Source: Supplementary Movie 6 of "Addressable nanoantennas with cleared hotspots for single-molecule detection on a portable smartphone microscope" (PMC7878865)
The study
The authors build DNA origami nanoantennas, each designed to hold two 100 nm silver nanoparticles with a free gap (hotspot) between them, intended to boost the fluorescence of dyes placed there. They test them for DNA detection on a confocal microscope and on a portable, battery-powered smartphone microscope.

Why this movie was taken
It is one of three smartphone recordings of the sandwich assay in buffer. There are no cells. Nanoantennas fixed on a coverslip carry three capture strands in the hotspot; they were incubated with 2 nM target DNA (34 nt, from the OXA-48 resistance gene of Klebsiella pneumoniae) and 6 nM imager strand carrying the red dye Alexa Fluor 647, then washed. Imaging is in an oxygen-removing photostabilizing buffer. Single greyscale panel: brightness is red emission under 638 nm laser light, collected by a low-NA (0.25) lens and the phone's monochrome camera. Resolution about 1.2 µm; no scale bar or clock. Exposure is given as 80 ms per frame for related movies; many frames in this file are repeats.

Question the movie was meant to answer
Can fluorescence from individual nanoantennas be followed with this simple microscope, and how does each spot's brightness behave over time under illumination?

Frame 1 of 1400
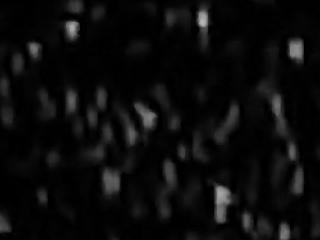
Each nanoantenna is a DNA origami scaffold fixed to the coverslip and designed to hold two 100 nm silver nanoparticles around an open gap. There, three capture strands can each hybridise to part of a 34-nt OXA-48 target, and the target's remaining free stretch binds an imager strand carrying Alexa Fluor 647. Because unbound imager was washed away, a lasting spot should mean a completed capture-target-imager sandwich. The silver pair concentrates the 638 nm excitation field in the gap and can speed the dye's emission, which should let a few dyes reach a phone camera through a lens that collects little light.

At the start, many separate sites already emit over a dark background, as expected if sandwiches had formed and free dye was removed. Their brightness ranges from barely visible to strong. This probably reflects one to three dyes per hotspot, one versus two silver particles, and differences in gap or alignment; neighbours closer than about 1.2 µm also merge, so the brightest or elongated patches may hold several antennas. Some signal could come from the silver itself or from nonspecifically bound imager.

One frame cannot separate these. Continued illumination can: a few dyes should blink or bleach in abrupt steps, a large cluster should fade more smoothly, and silver scattering should persist.

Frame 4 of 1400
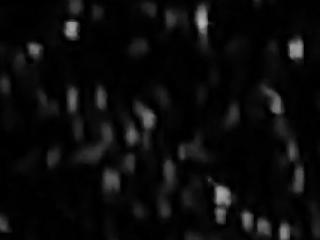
Individual hotspots are already switching independently. Several weaker sites have gone almost dark, including one near the left edge and one just beside the central cluster, while a few others, such as the one between the two bright spots near the bottom, have brightened. The strongest antennas hold nearly steady, so a drop in laser power or focus is unlikely. One curved patch lost its lower end but kept its upper one, which supports the idea that elongated patches contain separate emitters.

Sites that vanish cannot be dominated by silver scattering, which would persist; their light probably came from one or very few Alexa Fluor 647 dyes entering a dark state or bleaching. The brightenings are probably dyes returning from dark states, since free imager was washed away. Steadier sites may hold several dyes or have a scattering contribution. Video compression can distort faint spots over so few frames, so only later frames can tell blinking from permanent loss.

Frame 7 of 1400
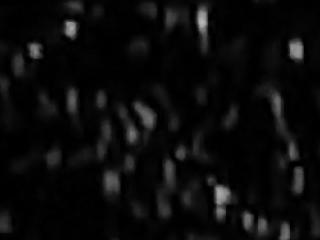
Weak hotspots keep switching in both directions, and some of the losses are reversible. The long curved patch near the right edge, whose middle stretch had roughly halved in brightness, has regained light there while its upper end has dimmed. The shorter curved patch just inside it has not recovered its lost lower end. A faint site near the left edge has brightened, and a weak spot has appeared to the right of the central cluster. Meanwhile, the site below one of the steady antennas to the left of that cluster has faded almost to background.

Recovery argues for Alexa Fluor 647 passing through dark states rather than bleaching where light returned; the lost lower end could be either. A new imager strand binding is less likely, because free imager was washed away. Opposite changes within one patch fit several antennas closer than the lens can separate, although compression may redraw such faint, blurred shapes.

The strongest antennas remain nearly constant, so illumination and focus are probably stable. They may hold several dyes whose blinking averages out, or have a scattering contribution; this interval cannot tell which.

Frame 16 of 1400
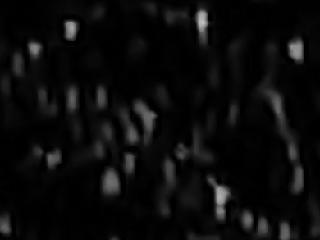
The hotspots keep switching independently, and the losses now fall into two kinds. The small site touching the upper left of the brightest pair nearly disappears and then returns within a few frames, as expected if an Alexa Fluor 647 dye briefly enters a dark state and recovers. A weak site at the top edge, near the upper-left bright antenna, goes dark early and stays dark, as does the spot that had recently appeared right of the central cluster. These could be longer dark states or bleached dyes; so short an interval cannot tell which.

Gains occur too: the site below the central cluster becomes progressively brighter, and a faint one emerges late beside the antenna to its left. Dyes returning from dark states probably explain these.

The strongest antennas still show no clear downward step, so their dyes have not visibly bleached. The changing outlines of merged patches are weaker evidence for separate emitters than I suggested, because compression redraws them between frames.

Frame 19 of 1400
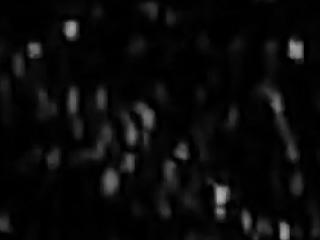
One of the strongest hotspots, the bright antenna near the top edge right of centre, has switched off. It was among the brightest sites at the start of this interval and is gone within two frames, while the other strong antennas barely change, so this is a local molecular event and not a loss of laser power or focus.

So abrupt a loss, with no intermediate level seen, best fits one Alexa Fluor 647 dye bleaching or entering a dark state; several dyes failing almost together is less likely, and the antenna detaching from the coverslip is also possible. I earlier suggested that steady, strong sites hold several dyes or scatter light; this one suggests that a single well-enhanced dye can look the same, and silver scattering contributed little here. The faint glow left just below may be a weaker neighbouring antenna.

Elsewhere, weak sites keep switching: one right of the central cluster brightens while the patch beside it fades.

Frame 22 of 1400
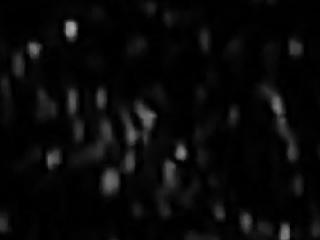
Two more of the strongest hotspots have lost light, in different ways. In the bright pair near the bottom, the upper antenna goes from full brightness to background within two frames, while its lower partner still emits, though more weakly. The pair was therefore at least two separate emitters, and the upper one was not dominated by silver scattering. An all-or-none loss again fits a single Alexa Fluor 647 dye bleaching or entering a dark state, with antenna detachment less likely.

The antenna at the upper right instead falls abruptly to little more than a third of its former displayed brightness and keeps glowing. That is more than losing one of two or three equally bright dyes would remove. The lost dye may have sat at a more strongly enhanced position, two of three dyes may have failed together, or the remainder could be scattering or an unresolved neighbour.

The antenna at the upper left stays steady, so laser power and focus are probably unchanged. A faint site in the upper field, right of centre, and the one right of the central cluster brighten, probably as dyes return from dark states.

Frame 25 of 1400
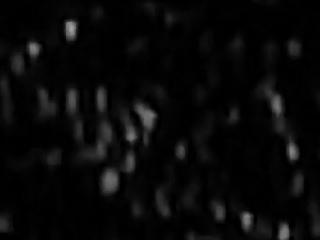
The hotspots keep losing dyes one site at a time. Below and to the right of the central cluster, two neighbouring antennas drop within two frames. The lower falls almost to background, so its light came mainly from Alexa Fluor 647, probably from one dye bleaching or entering a dark state. The upper falls to a weaker level and keeps emitting, as does a site at the lower left. Loss of one of two or three dyes would explain these partial drops, but a dye that was dark for part of an exposure could look the same.

The site in the upper field, right of centre, fades again after its recent brightening, which fits reversible blinking. At the bottom of the curved patch one emitter brightens while the stretch above it dims, so they now look separate, reviving the case for several antennas there.

The upper-left antenna and the large spot below the cluster hold steady, so illumination is probably unchanged.

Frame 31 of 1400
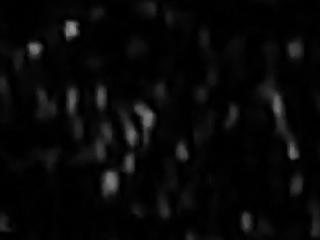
Two more hotspots lose essentially all their Alexa Fluor 647 emission. Near the bottom right, the antennas on either side of a surviving neighbour are still clearly lit midway through the interval, then both fall to background by its end with no intermediate level visible. The antenna between them keeps emitting, only somewhat more weakly, and the upper-left pair stays bright, so a regional loss of laser power or focus is unlikely. Each loss most simply fits a single dye bleaching or entering a long dark state. Their near-coincidence is probably chance, although detachment or several dyes failing together cannot be excluded.

Weaker sites behave differently. The one beneath the left member of the upper-left pair fades through an intermediate level, which could mean more than one dye or blinking within exposures. A faint site in the upper field, right of centre, and another just above and right of the central cluster brighten, probably as dyes leave dark states.

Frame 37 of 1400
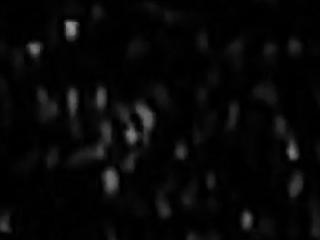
The curved patch near the right edge has now come apart into separate emitters because its brightest stretch has lost its Alexa Fluor 647 signal. That stretch is still strong midway through the interval, then falls to background within about three frames, while the lowest emitter stays bright and weaker light remains above and between. So local a loss, with no intermediate level seen, most simply fits one dye bleaching or entering a long dark state. It also settles the question left open earlier: the patch holds at least two antennas, probably three or more, and compression alone did not create its changing outline.

Dimmer sites still switch both ways. The one just below the central cluster drops early and stays weaker, perhaps after losing one of several dyes. One beside the upper-right antenna and another in the lower field, right of centre, emerge late, probably as dyes leave dark states. The upper-left pair remains bright, so illumination probably has not changed.

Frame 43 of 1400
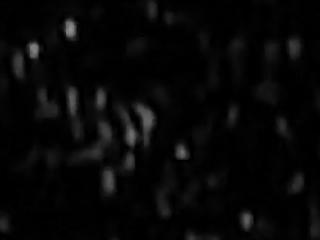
The last bright hotspot of the former curved patch has now lost its Alexa Fluor 647 emission. The lowest emitter falls from strong to a faint trace within two frames and is at background by the end, while the weaker one just above keeps emitting. Because they fail separately, they are almost certainly different antennas. One dye bleaching or entering a long dark state explains the drop most simply; the brief trace could be a dye that went dark partway through an exposure, a second weak emitter or compression residue.

The large spot below the central cluster behaves differently: late in the interval it drops by about a third and keeps emitting. Losing one of several dyes, or one of several unresolved antennas, would do this.

Other dyes probably left dark states: a site left of the upper-left pair and one at the top edge brighten early and stay lit, and the antenna right of the central cluster brightens later. The two sites that emerged late in the previous interval have already weakened, as expected for short bright periods between dark states. Gains and losses together, with the upper-left pair still bright, argue against a change in illumination.

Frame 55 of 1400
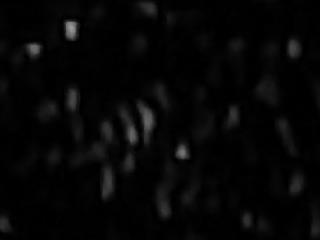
The hotspots keep losing Alexa Fluor 647 emission, mostly in the left of the field. The antenna below and left of the upper-left pair, the one just above and left of the central cluster, and the small upper lobe of the patch between them are all lit midway through, then all fall to background or near it within about three frames and stay dark. The antenna between the last two keeps emitting, so illumination did not fail. Each loss fits one dye bleaching or entering a long dark state.

Three losses so close together look linked, but need not be. Abrupt losses have been arriving at roughly one every three frames across the field, and at that rate bunches of two or three are expected by chance among independent dyes. Compression updating several faint sites at once remains possible, but is not needed.

The bright antenna near the bottom right switches off early, then returns weakly by the end. Its recovery favours blinking over detachment or bleaching of every dye; the lower level could mean fewer active dyes or a dye dark for part of an exposure.

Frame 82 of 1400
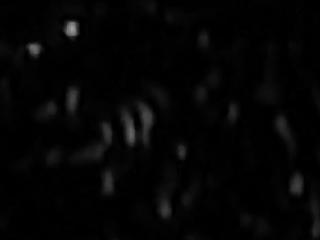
Blinking is now clear at a strong hotspot. The bright antenna to the lower right of the central cluster falls to about a quarter of its level, recovers to nearly its former level within about four frames, then ends weak. Return to a similar level argues against bleaching or detachment for the first drop, and fits one dominant Alexa Fluor 647 dye, or a few, cycling through a dark state. The lower central antenna near the bottom similarly almost vanishes, then returns, so even abrupt, deep losses at bright sites need not be permanent.

Other sites lose light without recovering here. The cluster's right-hand patch, its brightest part, loses its upper arm early and then drops again by about frame 67, ending at little more than half its level at the start of the recording; several unresolved emitters losing dyes one after another would do this. The antenna below the upper-left pair loses about a third of its light soon afterwards. The antenna just below the central cluster dips and recovers, then goes dark abruptly by the end, the one at the lower-left edge disappears midway, and the upper-right antenna weakens unevenly until it is almost gone. Bleaching or longer dark states could explain these. The upper-left pair remains strong, so illumination probably held.

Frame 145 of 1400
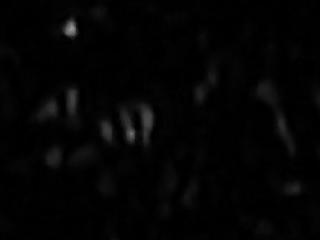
One of the steadiest hotspots has now lost its Alexa Fluor 647 emission. The left antenna of the upper-left pair holds its level until about frame 136, then is at background three frames later, while its partner stays bright. Its light was therefore not mainly silver scattering. So complete a loss in one step, with no intermediate level, most simply fits one well-enhanced molecule that had been emitting steadily since the start. Bleaching, a long dark state or detachment all remain possible.

Other hotspots are lost at different times. The antenna below and left of the central cluster is dark early and stays so, as is the one farther right of the cluster; the site just left of the cluster drops late. The lower central one dips, recovers, then fades again, which fits blinking, and the one to the cluster's lower right flickers before almost disappearing. The antenna below the former curved patch drops to a much weaker level around frame 106 and stays there, as expected if one of several dyes, or one of two unresolved emitters, was lost. The cluster's antennas persist.

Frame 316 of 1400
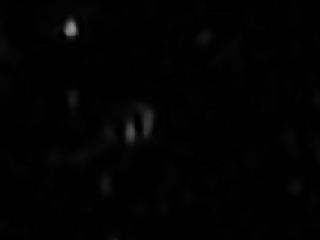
The population of active hotspots is thinning, as expected if Alexa Fluor 647 bleaching accumulates beneath the reversible blinking: only about five spots stand clear of background at the end. The surviving upper-left antenna stays strong throughout, so falling laser power is unlikely to explain the losses.

Sites fail at different times. The streak remaining from the former curved patch disappears early, while the site just left of the central cluster fades gradually. In the cluster, the middle antenna's upper arm switches off around frame 232 but its lower part persists, so these were probably separate emitters. A few frames later the cluster's left member falls abruptly to about a third of its level and then flickers around that lower level. The remaining light could be a second, weaker dye or an unresolved neighbour.

The antenna farther left, below the upper-left survivor, jumps around frames 196 to 199 to the level it held before its earlier partial loss, then drops back. This fits a second dye that had been dark, not bleached, and returned briefly. Afterwards the site flickers, almost dark at some moments and lit again at others. The lower-left site dims, briefly brightens beyond its starting level, then fades again, most simply by blinking. The upper-left survivor could hold a long-lived dye or several, or include silver scattering; its steadiness alone cannot decide.

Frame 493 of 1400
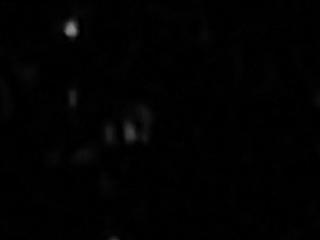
An antenna that had been dark for a long time has switched back on. At the position of the left member of the upper-left pair, a strong spot appears within three frames at about frame 397, holds until about 436, and is gone three frames later. Its brightness while lit matches the level before its earlier loss. That loss was therefore neither detachment nor bleaching: most simply, one Alexa Fluor 647 molecule sat in a dark state for more than 250 frames. Leftover imager binding there is possible but less likely after washing, and would not be expected to restore the same level. The matching levels also show that illumination and focus had not changed much.

The antenna below the upper-left survivor repeatedly disappears and returns within a few frames, as expected for fast blinking. The cluster's left member flickers too, but around its reduced level, without regaining its earlier brightness. In the upper field, right of centre, a site flashes briefly around frame 382 and is otherwise close to background.

Losses still accumulate: the cluster's right-hand patch falls gradually to about half its level by the end, and the weak site at the lower right goes dark around frame 400. The survivor flickers more deeply than before but returns to nearly full brightness, so at least part of its light probably comes from dyes that blink.

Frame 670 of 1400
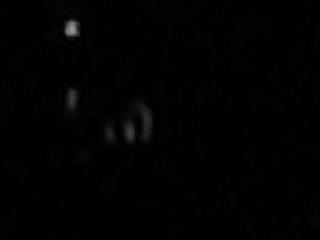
The few antennas still active are now mostly blinking, with few new losses. The antenna below the upper-left survivor switches between near background and roughly half its starting level every few frames throughout, and the cluster's left member flickers in the same way at its lower level. Neither shows a longer bright or dark period, and their average brightness hardly changes from beginning to end. Their Alexa Fluor 647 dyes are probably blinking faster than can be followed here, so neither site is mainly silver scattering. Noise and compression probably exaggerate the swings of such faint spots, but the middle antenna of the cluster flickers far less, so a general brightness change does not cause them.

The cluster's right-hand patch changes more slowly: it brightens around frame 545 and stays slightly stronger than at the start, so its earlier weakening was partly reversible, not entirely a permanent loss.

The spot at the bottom edge fades and is gone by about frame 600. It could be bleached or in a long dark state. The survivor stays strong apart from brief dips, so laser power and focus probably held.

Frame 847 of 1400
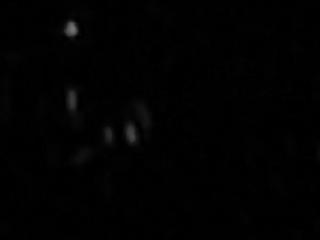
Blinking still dominates, but one emitter in the cluster is lost in this interval. The lower stretch of the cluster's right-hand patch is lit until about frame 733, then falls to near background within a few frames and stays there, while a weak upper part lingers to the end. This fits at least two unresolved emitters, one bleached or in a long dark state, with the other still active. The middle antenna beside it stays lit, so laser power or focus did not cause the loss.

The antenna below the upper-left survivor and the cluster's left member keep switching between near background and lit every few frames, with no longer dark period and no change in average level. Their Alexa Fluor 647 dyes are probably still cycling through short dark states, and the steady average argues against bleaching of a dye at either site here. The faint site at the cluster's lower left also persists at an unchanged average level.

In the upper field, right of centre, a weak spot flashes around frame 718 and is gone again. A dye there that had been dark probably emitted briefly, although a single faint flash is weak evidence. The survivor dips often but returns to nearly its full brightness each time, as expected if one or more of its dyes blink.

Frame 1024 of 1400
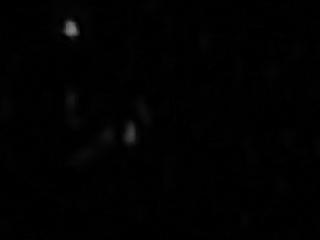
Dark states still control most of the remaining emission, and one hotspot that is usually dark switches back on for a time. In the upper field, right of centre, a spot emerges faintly from about frame 945, is clearest near frame 994, then is almost gone by the end. It probably belongs to an antenna that faded much earlier, so at least one Alexa Fluor 647 dye there had survived; leftover imager binding is less likely after washing.

The cluster's left member and the antenna below the upper-left survivor continue their rapid flicker. Each goes from near background to lit and back within a few frames many times, and neither has a lasting bright or dark period. Blinking therefore remains likelier than bleaching at both, although loss of one dye among several could not be seen against such swings.

The cluster's right-hand patch brightens for some tens of frames around frame 925 and then weakens again. Some of its dyes were therefore in a dark state, not bleached, although its lowest stretch regains only a little of the light it lost. The middle antenna stays lit. The survivor also stays lit but averages somewhat lower late in the interval, which could reflect more blinking among its dyes or the start of a slow general loss of light.

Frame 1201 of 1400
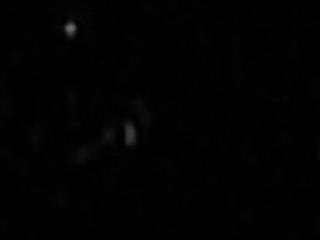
The usually dark hotspot in the upper field, right of centre, is active again. It flashes repeatedly, most clearly around frames 1060, 1081, 1087 and 1096, and is dark from about frame 1105 to the end. Such a cluster of short flashes fits an Alexa Fluor 647 dye leaving and re-entering dark states before a longer dark state or bleaching.

The cluster's right-hand patch brightens around frame 1060, weakens to near background by about frame 1115, then regains a weaker glow, so its dyes are probably still cycling through dark states. The antenna below the upper-left survivor and the cluster's left member keep flickering rapidly; the former still flashes to roughly half its starting brightness many times, so neither has lost all its active dyes.

A slower trend now appears beneath the blinking. The survivor's average falls by about a fifth over the interval, and the steadier middle antenna dims by a similar or slightly smaller share, with no sharp step at either. Because both decline together, a slow drop in laser power or focus can no longer be excluded; bleaching among several dyes at each site could look the same. The survivor's rapid dips do not coincide with those of its neighbours, so much of its light probably comes from blinking dye, but a scattering contribution remains possible.

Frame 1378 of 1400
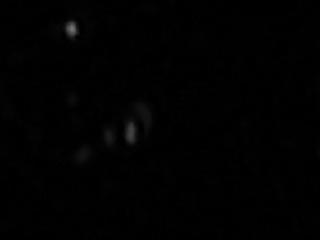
The remaining hotspots keep blinking while the slow dimming continues. The cluster's left member is usually faint but flashes repeatedly to nearly the level of the middle antenna, for example around frame 1216, and falls back within a few frames. The antenna below the upper-left survivor does the same, flashing from near background to lit and back throughout. At least one Alexa Fluor 647 dye therefore survives at each site and is probably cycling through short dark states. The antenna below the survivor now averages less than in the previous interval, so a partial loss of dyes, or longer dark states, is possible there.

The cluster's right-hand patch also brightens and weakens several times without matching either of its neighbours. Such uncoordinated changes point to independent blinking for the fast fluctuations.

The survivor's average falls further, by roughly a fifth, and still without a clear step, while the middle antenna dims more slightly. Gradual loss of dyes at a site holding several, a slow decline in laser power or focus, or both could produce this. It also means that the survivor is not constant, so its light is not purely stable silver scattering; several dyes blinking and bleaching, possibly with some scattering, fit it better.

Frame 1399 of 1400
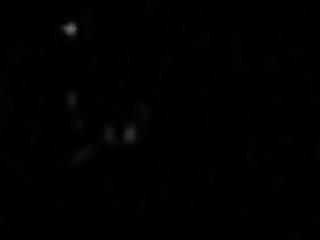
The recording ends with the last few hotspots still blinking. The cluster's left member brightens slightly, drops to background, returns to match or exceed the middle antenna, then weakens again. The antenna below the upper-left survivor brightens, fades almost completely and is lit again at the end. At least one Alexa Fluor 647 dye therefore survives at each site, probably cycling through dark states. The right-hand patch stays lit while the left member is dark, then falls to background and regains only a trace; bleaching or another dark state could explain this.

The middle antenna dims twice, the second time just as the left member peaks, and partly recovers each time. Some of its light probably comes from dye too, though compression could account for part of such dips.

The survivor fluctuates without a lasting step, so illumination probably held over these last frames, but it ends at only about half its brightness at the start of the recording. Its mix of dye emission and possible silver scattering remains unresolved. Most of the original sites are dark, consistent with accumulated bleaching, but earlier late recoveries mean darkness alone does not prove it.

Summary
Each DNA origami nanoantenna is designed to capture OXA-48 target DNA between two silver particles. The bound target then holds an Alexa Fluor 647 imager strand in the hotspot, where the enhanced field should make a few dyes visible to a phone camera. Times are given as frame numbers, because there is no clock and many frames are repeats.

At frame 1, about fifty sites emit at different strengths. By frame 22, strong sites near the top and bottom have switched off within about three frames, and the upper-right antenna has dropped to little more than a third. Sites keep failing one by one, leaving about thirty spots at frame 55, sixteen at 145 and five at 316. The left antenna of the upper-left pair goes dark at about frame 139, returns at its old level from about 397 to 436, and goes dark again. Later, the antenna below the upper-left survivor and the cluster's left member flicker every few frames, and an emitter in the cluster's right-hand patch is lost near frame 736. The survivor dims slowly, mostly after about frame 950, to roughly half its starting brightness.

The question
The movie answers this partly. It clearly shows that separate spots can be followed: well-spaced sites stay in place and switch independently while others hold steady. Many behave like one or a few dyes, with abrupt losses (frames 16–22, 25–37, 136–139), partial drops (near frame 22 and frame 237) and reversible switching (frames 397–439). The active population also thins, consistent with bleaching (frames 1–316).

It does not prove that every spot is one antenna, since patches contain unresolved neighbours. Nor does it give dye numbers: compression and fast flicker obscure steps, and late recoveries mean a dark site need not be bleached. The survivor and the cluster's middle antenna decline together late on, so a slow loss of laser power or focus cannot be excluded there. With no target-free control shown, specific binding is inferred.

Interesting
First, sites dark for a long time switched back on (frames 397–436; intermittently around 990–1096). I am confident of the reactivation, because the first site returned at its earlier brightness. Similar late returns occur in a second sandwich recording (Supplementary Movie 7) and in one described simply as Alexa Fluor 647 in the hotspot (Movie 1), which makes rebinding of stray imager less likely. Cyanine dyes can form long-lasting dark thiol adducts that later release the dye, with thermal lifetimes of minutes in thiol buffers [PMC9884076]; whether this buffer allows that, or the silver plays a part, is unknown. Varying the buffer's redox components and laser power, and comparing origami without silver, would test it.

Second, the upper-left survivor outlasted nearly all others. Its growing flicker and slow decline suggest blinking dye, perhaps several molecules, with or without some silver scattering; I cannot choose. Fluorescence lifetime, dye-free controls and electron microscopy of the same antenna would separate these.

Third, several bright sites went dark without a visible intermediate level, despite three capture strands. Later work from the same group states that in this earlier antenna design more than 70% of structures captured only a single target [PMC12510279], so one dye per hotspot is the likeliest reason. My confidence is moderate, since the movie itself does not count dyes. The near-coincident losses before frame 55 need no special cause: at that rate of loss, such bunching is expected by chance. Uncompressed step counting across target concentrations, and antennas with a single capture strand, would test this.

